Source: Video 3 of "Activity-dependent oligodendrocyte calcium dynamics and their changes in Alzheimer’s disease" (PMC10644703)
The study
The authors use in vivo two-photon microscopy through a cranial window over mouse motor cortex to film calcium signals in oligodendrocyte-lineage cells, in healthy mice and in a mouse model of Alzheimer's disease (App NL-G-F/NL-G-F knock-in), with drugs that alter neuronal activity or block transmitter receptors.

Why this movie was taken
Movies 2 and 3 are cited together for the comparison of 5-month-old App NL-G-F/NL-G-F mice with age-matched controls. There is no individual caption; from the order of the files this one is probably the App NL-G-F/NL-G-F mouse, but it could be the control. GCaMP6, a calcium indicator (brighter when calcium rises), is expressed under the PLP promoter. Single panel in pseudocolour, apparently from dark purple (low) through orange and yellow to white (high). Imaging was 100–250 µm below the brain surface. 500 frames; the methods give 0.5 or 1 s per frame, not stated which. No clock or scale bar; full imaging fields were about 200 µm wide, but this view may be cropped.

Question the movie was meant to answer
Where and how often does calcium change in the cell body and processes of an oligodendrocyte-lineage cell at this age, for comparison between genotypes?

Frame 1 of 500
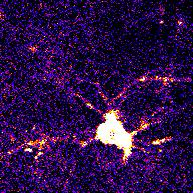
A single oligodendrocyte-lineage cell in living mouse motor cortex fills the view, its cell body sending out several thin processes through tissue that otherwise gives little signal. The PLP promoter drives GCaMP6 mainly in oligodendrocytes but also in some precursors, so the exact stage is uncertain; the few, long and sparsely branched processes suggest a cell that has matured, and the long, straight distal stretch above the soma is probably a process running toward or along a myelinated axon.

In such cells, other work shows that calcium enters through membrane channels and transmitter receptors or leaves the ER and mitochondria, often within one small stretch of process. These local rises can follow axonal activity and help regulate myelin sheath growth and retraction. The movie asks how often and where they occur at 5 months, when amyloid in App NL-G-F mice could alter them; this cell's genotype is not certain.

At the start, GCaMP6 signal is highest in the soma and its thick process bases, and patchy along the processes. The soma is saturated at this display, so further rises there could be hidden, and one frame cannot separate raised calcium from thicker, indicator-rich cytoplasm. The bright patches are therefore candidate active sites, to be tested by whether they change.

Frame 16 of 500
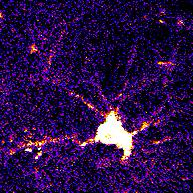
The cell has more processes than the first frame revealed, which weakens the earlier reading that it is sparsely branched. Calcium probably rises and falls separately in several of them over these 7.5–15 s. GCaMP6 signal in the long distal stretch above the soma fades by about frame 6. A short domain on the lower right process stays high until about frame 11 and then falls by about half within a few frames. A steep process running away from the soma peaks near frame 10, and a short, separate segment beyond it peaks at 13–16.

A depth shift of the tissue could also exchange thin branches in view. However, the soma, the compact spots beside the left process and the neighbouring branches hold their place and brightness while these four sites change at different times, as expected if calcium enters or leaves stores locally in each stretch.

The process toward the left of the soma stays visible throughout, with patchy signal and no clear travelling wave. The compact spots beside it barely change, so they are poor candidates for calcium activity and may be autofluorescent deposits, which other work finds in mouse cortical oligodendrocyte-lineage cells from about three months of age (PMC10067636).

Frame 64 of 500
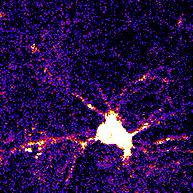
Calcium probably rises and falls independently in separate processes over these 24–48 s, rather than across the whole cell. GCaMP6 signal in the distal segment beyond the upper-left process peaks near frame 24 and is much weaker by 32. Two branches descending from near the base of the left process brighten from about frame 52 and are clearest near 55–57, and one fades again by 64. An arching process above the soma also strengthens a little by then.

Process growth could not produce such long branches in seconds, and the same paths can be made out faintly between the bright phases. A depth shift is less likely than local calcium change, because the compact spot beside the upper-left segment, those by the left process and the other branches stay steady while each of these stretches brightens in turn.

Onsets of several seconds suit local calcium entry or store release. In cultured oligodendrocytes, transients of this kind in the processes depend on both (PMC7438061). No wave travels visibly from the soma, whose saturation still hides any rise there.

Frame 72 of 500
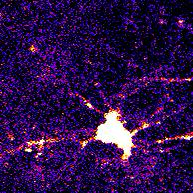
Two distal processes raise calcium together over these 4–8 s, while the process bases nearest the soma change little. A long, nearly horizontal stretch of the upper arch brightens from about frame 67 and peaks near 71. The outer part of the lower right process rises over the same frames and peaks near 72, toward the edge of the view. The branch descending from the left process is meanwhile returning to its resting signal.

GCaMP6 signal rises several-fold in each stretch without the process moving sideways, and the compact spots and other branches hold steady, so local calcium entry or store release is more likely than tissue movement. Their near-simultaneous onset could reflect shared axonal input, chance, or a common signal reaching both branches; a slight tilt favouring this side of the cell is a weaker alternative.

The brightening stays in the outer stretches, with no visible spread from the soma. The isolated upper-left spot only flickers, and the saturated soma remains uninformative.

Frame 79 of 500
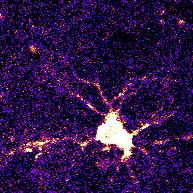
A small domain just beneath the cell body raises calcium strongly over the last few seconds of this interval. Its GCaMP6 signal is at resting level until about frame 74, starts up by 75–76 and reaches roughly four times that level by 78–79, while the soma edge beside it and the neighbouring processes barely change. Local calcium entry or store release on a short process or varicosity near the soma would explain this.

The two distal stretches that brightened before are now recovering. The long horizontal stretch is down to about half of its rise by frame 77, and the lower right process dims over the same frames, as expected if pumps or stores are clearing calcium there. At frames 73–74 one continuous process links the soma's apex to that stretch, so it belongs to the upper arch. Signal on the arch nearer the apex peaks later, near 78, which could be a spread toward the soma or a separate rise.

The left process and the compact bodies beside it stay steady. Small bodies lie between the lower one and the process, so swellings on a side branch remain possible as well as autofluorescent deposits. The soma stays almost fully saturated.

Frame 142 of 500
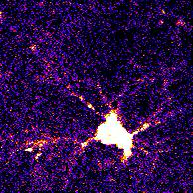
The left process gives a clear local calcium event. A compact domain midway along it brightens from about frame 116, peaks near 121 at about twice its resting signal and is back near rest by about 127, so it lasts about 5–10 s. The swellings beside it hardly change, which suits calcium entry or store release in one small domain. The domain lies where a second, thin process crosses the main one, so either could hold it.

This is not the only active site over these 31.5–63 s. The domain beneath the soma returns slowly to rest, over roughly 10–15 frames, and another small domain just above the base of the left process is raised at frames 103–110. Each acts alone, so the cell's processes probably behave as separate calcium compartments.

Elsewhere, the upper branches and the lower right process keep their positions and change only modestly. The outer left process dims gradually through the interval, perhaps from slowly falling calcium or a small change in depth. No wave visibly joins these sites, and the soma remains saturated.

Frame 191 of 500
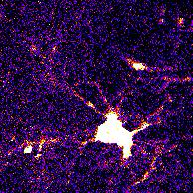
Several processes raise calcium one after another over these 24.5–49 s, ending with the strongest event so far. On a distal process above and to the right of the soma, GCaMP6 signal starts up at about frame 188 and is intense by 190–191, roughly four times its earlier level, so the rise takes only about 1.5–3 s. It tapers into the process on both sides, as expected if calcium enters or leaves stores locally and spreads a short way.

Earlier, the branch descending from near the left process is bright from about frame 165 to 183, two to three times its resting signal. The long horizontal stretch of the arch then brightens from about 182, repeating its rise near frame 71, and a curved branch below and right of the soma is raised from about 184. The processes do not move sideways and the compact spots stay steady, so successive local events explain this better than a depth shift.

The larger swelling beside the left process brightens in frame 191, but its signal jumps from frame to frame here, so this may be a flicker and is not yet good evidence for calcium. No wave links the active domains.

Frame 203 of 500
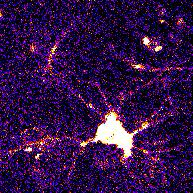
The distal domain above and to the right of the soma keeps its calcium high for most of these 6–12 s. Its GCaMP6 signal fluctuates around 80–90% of the peak, is nearly as strong at frame 198 as at 191, and only begins to sag at 203. Signal also rises along the process continuing away from it, peaking near 198–200, so calcium probably spreads outward or that stretch is recruited later. GCaMP6 itself recovers faster than this, so continued entry or store release must be keeping the domain elevated.

A curved process far to the upper left begins its own event. It brightens from about frame 193 near its outer end, peaks there at 198, and is still rising farther along it, toward the soma, at 203. The curved lower right branch fades over the same time, as if its separate rise is ending.

The larger swelling beside the left process was bright in single frames only and is back at its usual level. Above the distal domain, compact intense spots lie at different sites in frames 199, 201 and 203, inside a dim, rounded area without any visible parent process. Mobile or blood-borne material, perhaps in a vessel lumen, is likelier than calcium in fixed domains.

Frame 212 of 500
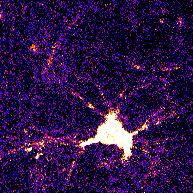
The base of the left process undergoes a large calcium rise over these 4.5–9 s. Its GCaMP6 signal climbs from about frame 203, passes half of its rise near 206 and saturates by 211–212, joining the soma without a gap. The descending branch beside it brightens from about 205, so calcium may extend into it, although that branch has also brightened alone. The main left process farther out changes little, and the compact bodies beside it stay steady, so local entry or store release near the soma is more likely than a tilt.

The distal domain above and to the right of the soma now recovers. It stays strong to about frame 209, even extending further along the process at 205, then falls quickly and is faint at 212, having been raised for more than 20 frames (over about 10–20 s). A late phase of fast clearance after a plateau suggests that entry or release stopped and pumps then prevailed.

On the curved upper-left process, the bright zone moves along it toward the soma, peaking near 205–206 at its inner part and fading by 211, so this rise probably spread slowly.

The intense spots are nearly gone at 204 and absent from 205, favouring mobile material.

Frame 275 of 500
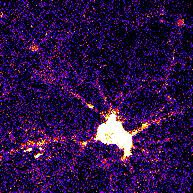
The left process base keeps its calcium high and then clears it slowly over these 31.5–63 s. Its GCaMP6 signal stays near saturation to about frame 220, falls to half of its rise by about 227 and approaches rest by about 250, an event of some 25 frames at half height (about 12–25 s). The descending branch fades over a similar period, which fits shared clearance. A dim gap then separates the base from the outer process again.

The distal domain that flared at 191 does not return fully to rest. It holds a plateau about twice its earlier level until frame 247 and drops to rest at 248, without any matching shift of the cell; sustained entry or release ending suddenly could explain this.

Smaller events occur elsewhere. The bent branch at the soma's apex is brightest at about 244–247, a spot on a short process right of the soma is raised from about 242 to 257, and a steep distal process at the far right begins to brighten by 270. Intense spots reappear briefly in the dim rounded area at 217–219, again at changing sites.

The swellings beside the left process persist, and the soma stays largely saturated.

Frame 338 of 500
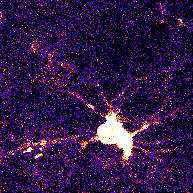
The outer left process undergoes a longer and more extended calcium rise than the earlier spot-like events. Its GCaMP6 signal begins to climb before frame 313, stays intense and nearly continuous from about 314 to 331, and is patchy again by 338, so it lasts about 9–18 s at half height. The stretch nearer the soma follows about 5 frames later (half-rise near 319–320), so calcium probably spreads inward along the process. The smaller swelling beside it does not follow, and no rise is visible at the process base.

Tissue movement is a weak alternative: the process keeps its position and width as it brightens, and most of the arbor is unchanged. Lower right branches have their own rises, one toward its outer end at about 306–313 and another, just below, at about 323–330, partly overlapping the left event. Shared input is possible, but their onsets differ.

Earlier in these 31.5–63 s, the steep distal process at the far right peaks near 281, and the horizontal stretch of the arch brightens briefly near 299, as it did at 71 and 186. The soma is still saturated.

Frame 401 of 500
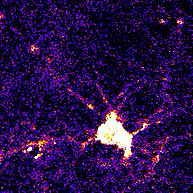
A long, straight segment below and to the right of the soma undergoes one of the largest calcium rises of the movie. Its upper end brightens from about frame 371–373, the lower part follows about 10 frames later (half-rise near 382–385), and the segment is bright along most of its length at 387–395 before breaking into patches by 401. A calcium rise travelling slowly along the segment over 5–10 s fits this order. Its straightness suggests a process or myelin sheath following an axon, but no link to this soma is visible.

The segment is faintly present on the same line before the event and does not move or broaden as it brightens, so depth drift is less likely than local calcium entry or store release with spread.

Other domains act briefly and separately. A spot on the descending branch is bright for about 4 frames near 368, and the outer end of the upper right branch is raised from about 383 to 396, after the straight segment has started.

The soma's centre falls further below saturation from about 350–370 and its bright outline shrinks slightly. That could be lower calcium or a slow change of depth bringing the section nearer an indicator-poor nucleus. The outer left process stays patchy.

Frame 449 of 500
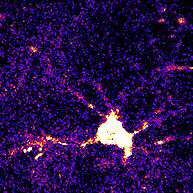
The right process fires a brief calcium rise spanning its branch point. GCaMP6 signal at its base and in both daughter branches rises together within one or two frames, peaks at 415–416 and falls to half by about 419, so the whole event lasts only 2–5 s. This fast rise and slower fall suits local calcium entry or store release near the fork spreading into both branches, and the left process and compact spots do not change with it.

Other sites follow separately. The straight lower right segment has returned to rest by about 405, and a more horizontal process above it is raised near 431–433.

On the left, a thin process that crosses the main one brightens from about frame 440 and fills the dim gap near the soma, peaking near 447. It includes the domain that was active at 121, so that site has probably been recruited again.

Far above and to the right, the outer part of the process that carried the strong event at 191 brightens from the view's edge at 441 and reaches inward by 449. This could be a calcium rise moving toward the cell, though only its inner part can be followed.

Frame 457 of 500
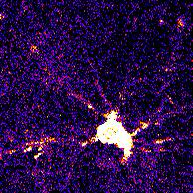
The cell shows no convincing new calcium event over these 4–8 s; two earlier rises are ending. The thin left process that filled the gap near the soma holds its GCaMP6 signal to about frame 452 and then falls to near rest by 453–456, as expected if calcium is being cleared. The outer part of the upper-right process fades from about 452 and is almost gone by 456, with no further inward advance, so its rise probably stayed local. Both decline within a few frames of each other, which could be coincidence or a shared end to the drive.

The branches of the right process look longer in some frames and shorter in others, but these changes are no larger than the ordinary flicker of so faint a signal. They neither show a repeat of the brief rise near 415 nor count against it. The two swellings by the left process persist.

Within the soma, the unsaturated pixels form a small ring by 457, perhaps because the section passes nearer the nucleus, from which GCaMP6 is usually excluded, or because somatic calcium is slightly lower.

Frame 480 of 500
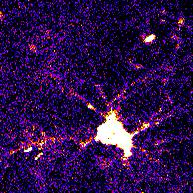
The upper-left process has a small calcium event near its outer end early in these 11.5–23 s. Its GCaMP6 signal there roughly doubles from about frame 458, stays high to 464 and is back near rest by 469, while the swelling nearer the soma and the compact spot beyond it do not rise with it. Local entry or store release in one short stretch is the simplest explanation.

The distal domain above and to the right of the soma, which flared at 191, becomes active again. It appears abruptly at about 470–472 and stays moderately raised to 480, well below its first peak, so the same stretch of process can be recruited more than once.

Above it, a compact spot is bright only at frame 465, and an intense elongated one lies at a different site at 480. Neither has a visible parent process and both fall in the dim rounded area, which could be a vessel lumen, so blood-borne or mobile material, as suspected near 199–204, is the likelier source.

The apical arch lengthens by 480. The soma's unsaturated ring has nearly filled: somatic calcium could have risen, but a section moving away from the nucleus would do the same.

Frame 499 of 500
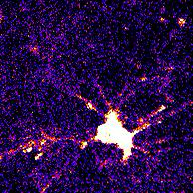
The upper branch of the right process ends the movie with a calcium rise in its outer part. Over these 9.5–19 s its GCaMP6 signal strengthens from about frame 489, and by 496–499 it is more than twice its resting level at the far end, as local entry or store release there would produce. The same stretch was raised at about 383–396, so this appears to be a recurring site rather than a branch that happens to come into focus. Its inner part runs beside a neighbouring branch, and both share the thick base that brightened near 415.

The distal domain above and to the right of the soma goes through a second rise. It climbs from its moderate level at 480 to a peak near 488–489, a little over half of its height at 191, and is back near rest by about 494–498. A varicosity in steady focus would not behave this way.

The two near-parallel strands of the apical arch are clearest at 485–490. The intense spot shifts to a new site by 482 and is gone by 483, which again suits mobile material.

The movie therefore shows many local events in separate processes, strongest at frame 191, and no visible wave from the soma. Somatic saturation still hides any rise in the cell body.

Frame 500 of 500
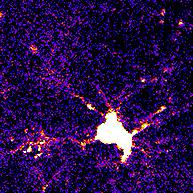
The cell shows no new calcium event in this last 0.5–1 s, and the changes are no larger than the flicker between earlier neighbouring frames. The upper branch of the right process keeps strong GCaMP6 signal near its far end but dims in the middle, while the stretch nearer the soma stays bright. The rise in its outer part is therefore still under way; one frame of patchiness in the middle probably reflects noise, and the movie stops before any recovery could be seen.

The upper-left process keeps its bright swelling, visible in both frames, so this is better read as a varicosity holding more indicator, or steadily higher calcium, than as a new event. The swellings by the left process also persist, and the soma stays almost fully saturated, so resting and raised somatic calcium still cannot be told apart.

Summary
This oligodendrocyte-lineage cell in living mouse motor cortex holds a bright GCaMP6 soma and sends thin processes into the tissue, probably toward myelinated axons. Short stretches of these processes raise and clear calcium one after another, mostly independently. In cultured oligodendrocytes, such local transients depend on store release and store-operated entry (PMC7438061).

The strongest event is a distal domain above and to the right of the soma: it rises within about 3 frames to frame 191, stays high to 209, holds a lower plateau to 247, and rises again more weakly at about 470–493. Other large events are the left process base (203–230), the outer left process (314–331), a straight lower right segment (371–403) and a fast rise across the right fork (414–419). I saw no wave from the soma.

The arbor holds its place throughout. Processes stay faintly visible between events and brighten without shifting, while the compact spots stay steady, so tissue drift explains little. A slow change of depth may contribute to the soma's central dimming.

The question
Mostly for the processes. Calcium changes in small, separate domains or stretches. Roughly two dozen local events stand out in 500 frames, about 3–6 per minute depending on whether a frame is 0.5 or 1 s; faint or very brief ones are missed. Most last about 5–25 frames, and several sites act more than once.

Somatic calcium is essentially unanswered, since saturation hides rises from frame 1 to 500. One cell of uncertain genotype cannot show an amyloid effect.

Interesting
First, event duration varies widely: the right fork recovers in about 5 frames (414–419), but the left base takes some 25 at half height and the distal domain keeps a plateau for about 35 frames more. Prolonged entry or store release may oppose clearance. I am confident of the events, but not of their source. Blocking store release or membrane channels would separate sources, and a calcium-insensitive red marker would exclude any remaining focus change.

Second, some rises spread along a process: down the straight segment (upper end near 372, lower part near 383), along the curved upper-left process (198 to 206) and inward along the outer left process. Confidence is moderate, as each path is short. Faster volume imaging with an axonal or myelin label would show whether they follow axonal activity.

Third, intense spots without visible parent processes appear at changing sites in a dim rounded area at 199–204, 217–219, 465 and 480–482. They may be blood-borne or mobile cellular material; confidence is moderate. A vascular dye with faster imaging would show whether they travel inside a vessel.

